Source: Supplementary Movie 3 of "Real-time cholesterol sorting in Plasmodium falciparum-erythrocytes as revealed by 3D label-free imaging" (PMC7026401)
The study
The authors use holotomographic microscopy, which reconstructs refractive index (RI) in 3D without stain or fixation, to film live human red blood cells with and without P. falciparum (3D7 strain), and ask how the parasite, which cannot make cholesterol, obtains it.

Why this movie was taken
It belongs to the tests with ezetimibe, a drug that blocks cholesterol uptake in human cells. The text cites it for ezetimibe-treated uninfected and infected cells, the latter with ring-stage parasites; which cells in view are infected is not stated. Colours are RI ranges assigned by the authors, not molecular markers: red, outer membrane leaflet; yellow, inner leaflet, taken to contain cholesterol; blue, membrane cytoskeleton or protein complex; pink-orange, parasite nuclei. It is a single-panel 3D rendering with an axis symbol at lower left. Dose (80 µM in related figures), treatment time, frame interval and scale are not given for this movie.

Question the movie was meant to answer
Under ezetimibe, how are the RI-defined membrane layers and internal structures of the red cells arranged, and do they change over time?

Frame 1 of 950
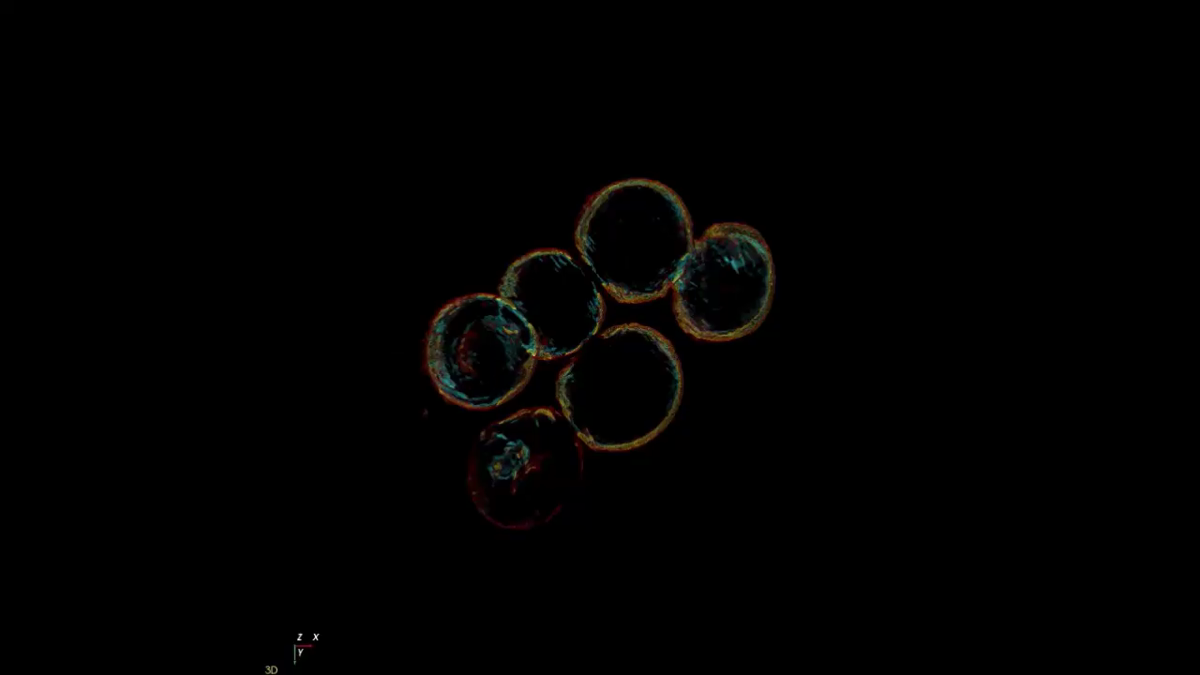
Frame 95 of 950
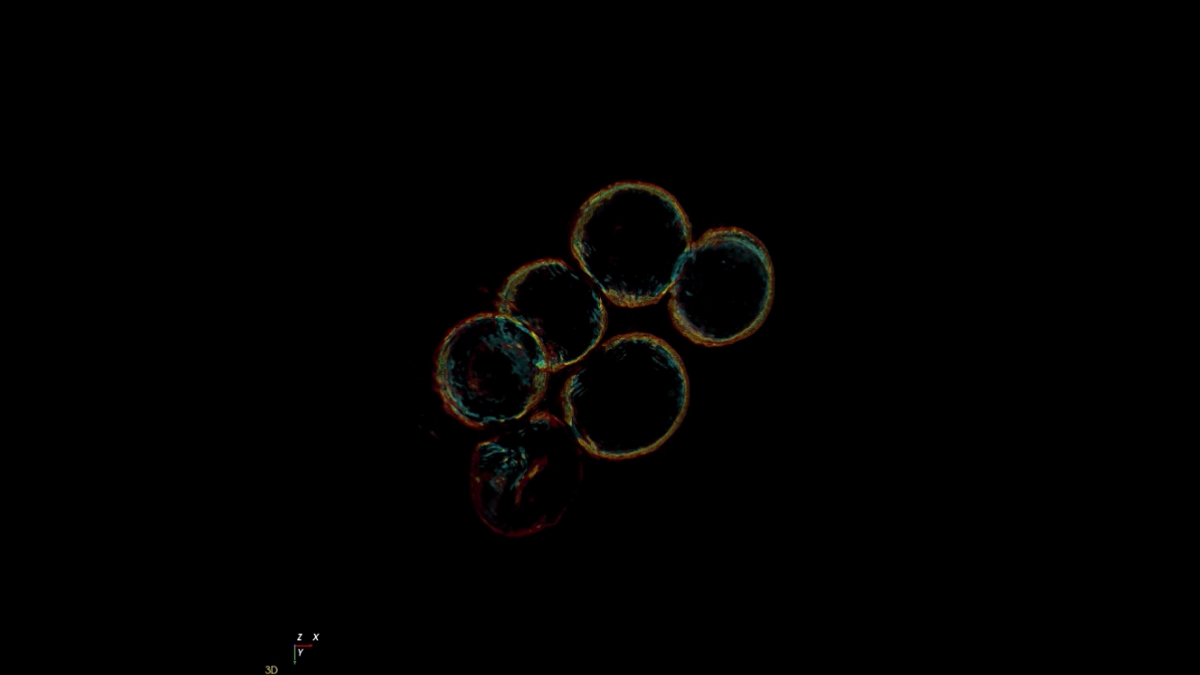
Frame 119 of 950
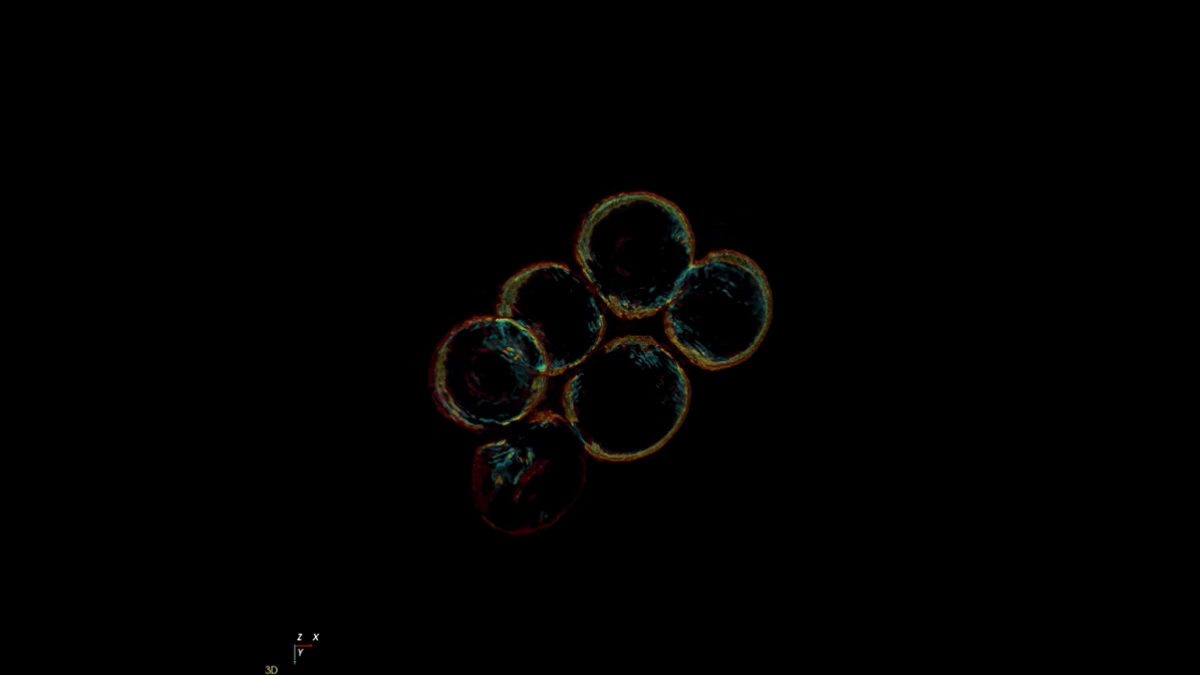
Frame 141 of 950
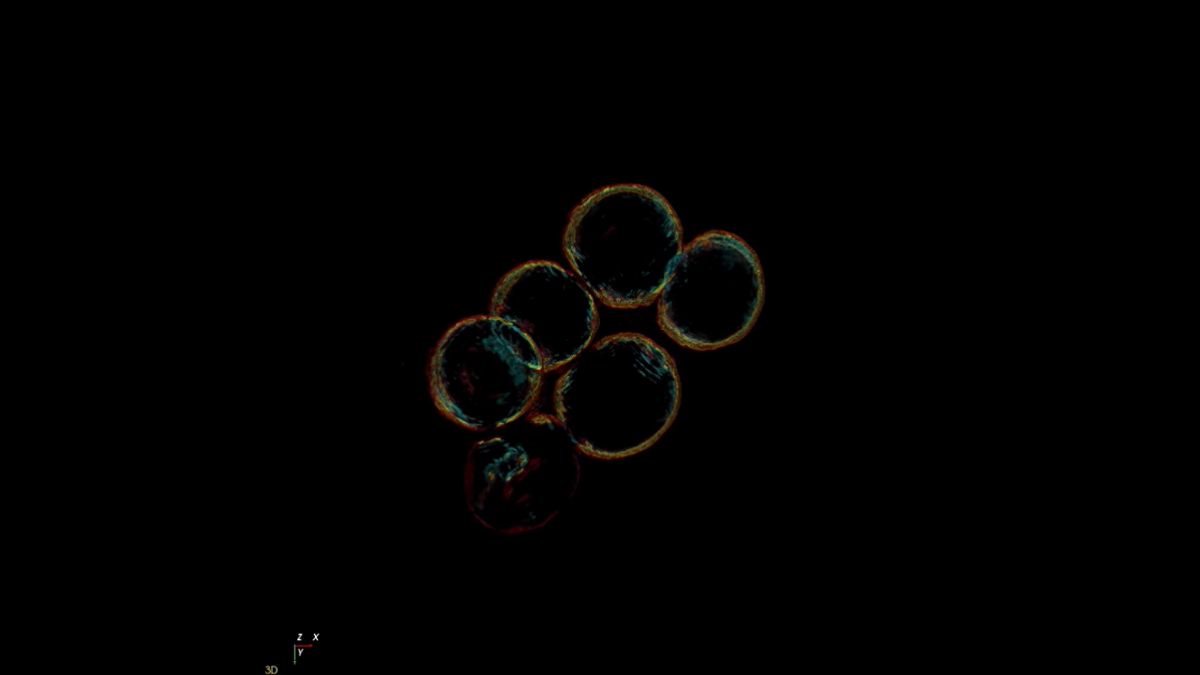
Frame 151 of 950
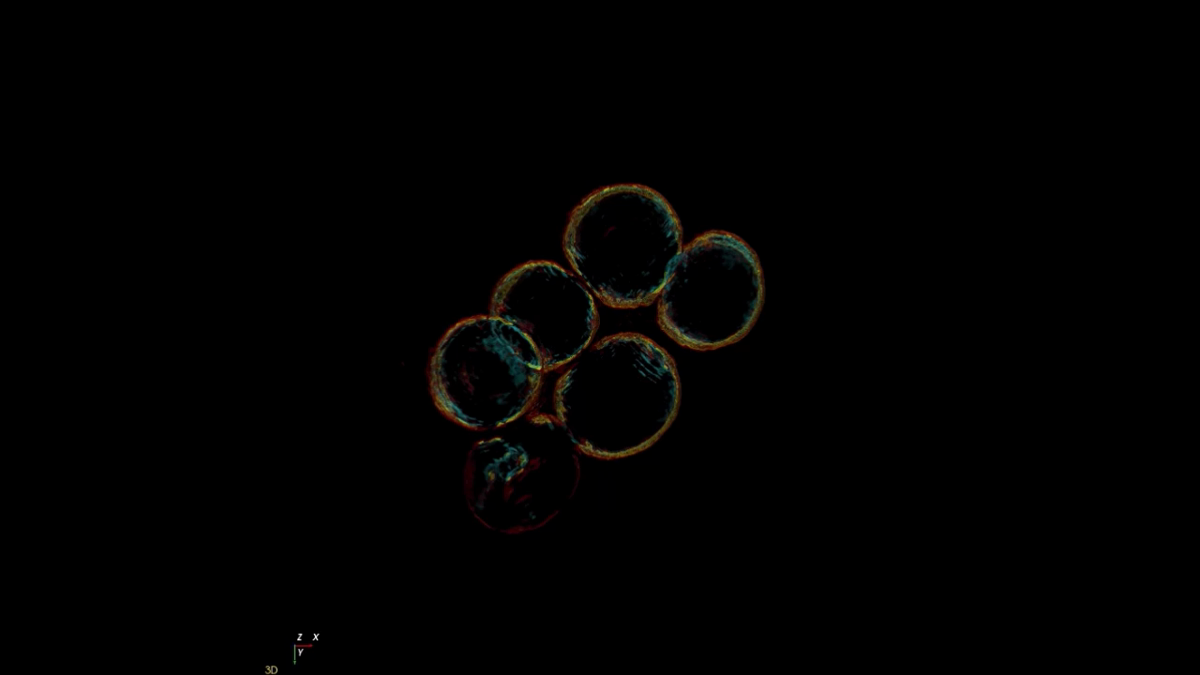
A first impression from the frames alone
The thin rim and the internal body imply opposite refractive indices for the same cytoplasm. Seen: most of the rim shows only outer-leaflet range, while the other cells pass through outer-leaflet, inner-leaflet and skeleton/protein ranges. Inference: a rim that stops at the first range suggests a low-index, haemoglobin-poor interior. The reversed nesting of the body instead suggests that its surroundings lie above the skeleton/protein range. Both are hard to hold at once. Either the rim bands are too thin to render because the edge is steep, or the body is a hollow high-index object in a dilute cell. The choice decides whether this cell has lost haemoglobin, and shows that the layer colours may not be comparable between cells.

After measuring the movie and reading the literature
Red-only rim need not mean lost haemoglobin
One red cell holding an internal body has an edge drawn almost only in the outermost colour while the body has its colours in reverse order; both are really in the movie, but they do not prove a contradiction, because the paper's own figures show such red-only edges over a filled cell interior, and the cause in this cell cannot be settled without the raw data.

What could not be tested comes first: there is no raw refractive index, dry mass or stage for this cell, so the cause of its rim is inferred, and two tests went against my simplest reading.

The observation is real in one cell. The lowest of six cells has more red-only rim and less yellow than every other measured cell in 36 of 36 time points: about half its rim is red-only and 12% carries yellow, against 0% and 98-100%. Lower thresholds sharpen the contrast. Its compact body has yellow inside cyan, averaged over 19 late time points.

The inference of opposite indices is only partly supported. It assumes that colour reports index alone. The printed ranges overlap, yellow spanning the other two, and Fig 1F plots index against its gradient. In Fig 4A,B one of two treated infected cells has a red-only flank beyond the dimple with grey cytosol filling it, and Fig 2D,E shows thin red stretches over grey. So a red-only rim can border a drawn cytosol, and the two observations need not conflict.

They may still reflect a more dilute cell. A toy model of a thin blurred flank gave a red-only rim in 1 of 16 settings, and only with dilute cytoplasm; at normal index yellow was present in 8 of 8. The raw panels in Fig 2A,B are dim on such flanks, which is compatible with either reading. Yellow seemed richer on the body side, but with contact masked the upper-left rim has 24% yellow against 6-16% elsewhere, above 20% in 9 of 29 time points. Uninfected Movie 1 loses yellow as gaps, with 3-9% red-only, so it does not reproduce the rim. Movie 2 has one partial match, an infected cell whose rim still had yellow at frame 1.

The first reader's steep-edge option is unlikely: the red band is as wide or wider than in the two cells measured, and dimmer. Published work is divided: FRET finds ring-stage hosts unchanged, one holotomography paper finds higher haemoglobin at ring stage, another a lower mean index.

Verdict: the paradox is more likely than not (about 55%) a product of display and cell shape; a dilute host is the main rival (about 30%). What survives is a caution for this rendering: missing yellow in one cell's rim should not be read as missing cholesterol or haemoglobin without raw index profiles.

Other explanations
1) Truly more dilute host cytoplasm, with a hollow higher-index body: about 30%. For: dim, wide red rim; toy model; no red-only rim in uninfected cells. Against: yellow and cyan occur inside the cell and on some of its rim, though contact explains part of that; ring-stage hosts show no haemoglobin change by FRET, 267 against 270 ps. Later stages do lose it, and the stage here is not established.
2) Height, focus or contact: about 10%. For: yellow at the top lies beside neighbours; the cell may sit at another height. Against: 36 of 36 time points, five other cells in the same field differ.
3) Steep edge with bands too thin to draw: about 3%. Against: red band as wide or wider and dimmer.
4) Sub-membrane low-haemoglobin zone known from trophozoite-stage cells: about 2%, untestable here.

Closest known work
Nearest opened: PMC7026401 itself (opened): draws the same red-only flank in Figs 2 and 4 without discussing it; what is left is only the caution that layer colours may not compare between cells or sides of a cell. PMC9673388 (opened, passages): same instrument; ring-stage cells show low-RI vacuole region and higher host haemoglobin concentration (34.2 against 30.3 g/dl); no layer colouring. PMC8889714 (opened, passages): holotomography, P. falciparum mean RI 1.373 ring, 1.371 trophozoite, 1.367 schizont, described as reduced; this conflicts with PMC9673388 at ring stage and favours rival 1. PMC2582953 (opened, passages): FRET, ring hosts unchanged, later hosts depleted, peripheral low-haemoglobin zone in trophozoite-stage cells. PMC13712753 (opened, passages): wide cell-to-cell haemoglobin variation; also compatible with rival 1. PMC4834482 (opening only): single-cell haemoglobin consumption. PMC2529332 could not be opened and is not used.

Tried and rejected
My earlier claim that the body side clearly reaches higher classes: weakened by the contact-masked test (upper left yellow 24%, 9 of 29 time points). My earlier use of Movie 1 as support: withdrawn, because its yellow loss is uncoloured gaps, not red-only. The toy model did not support thinness plus blur at normal index. First nesting profile locked on to a streak and was replaced. Frame 49 outline was faulty (6678 px against about 10,500) and dropped from the angle map but kept in the medians and in the 36-of-36 counts. Some circle fits of the upper cells were off, so pixel widths are used only for the left and centre cells, from fixed centres. The contact-masked test used fixed neighbour centres from frame 163 on. Fixed rays for the Movie 2 flanks missed the drifting cell and were not used.

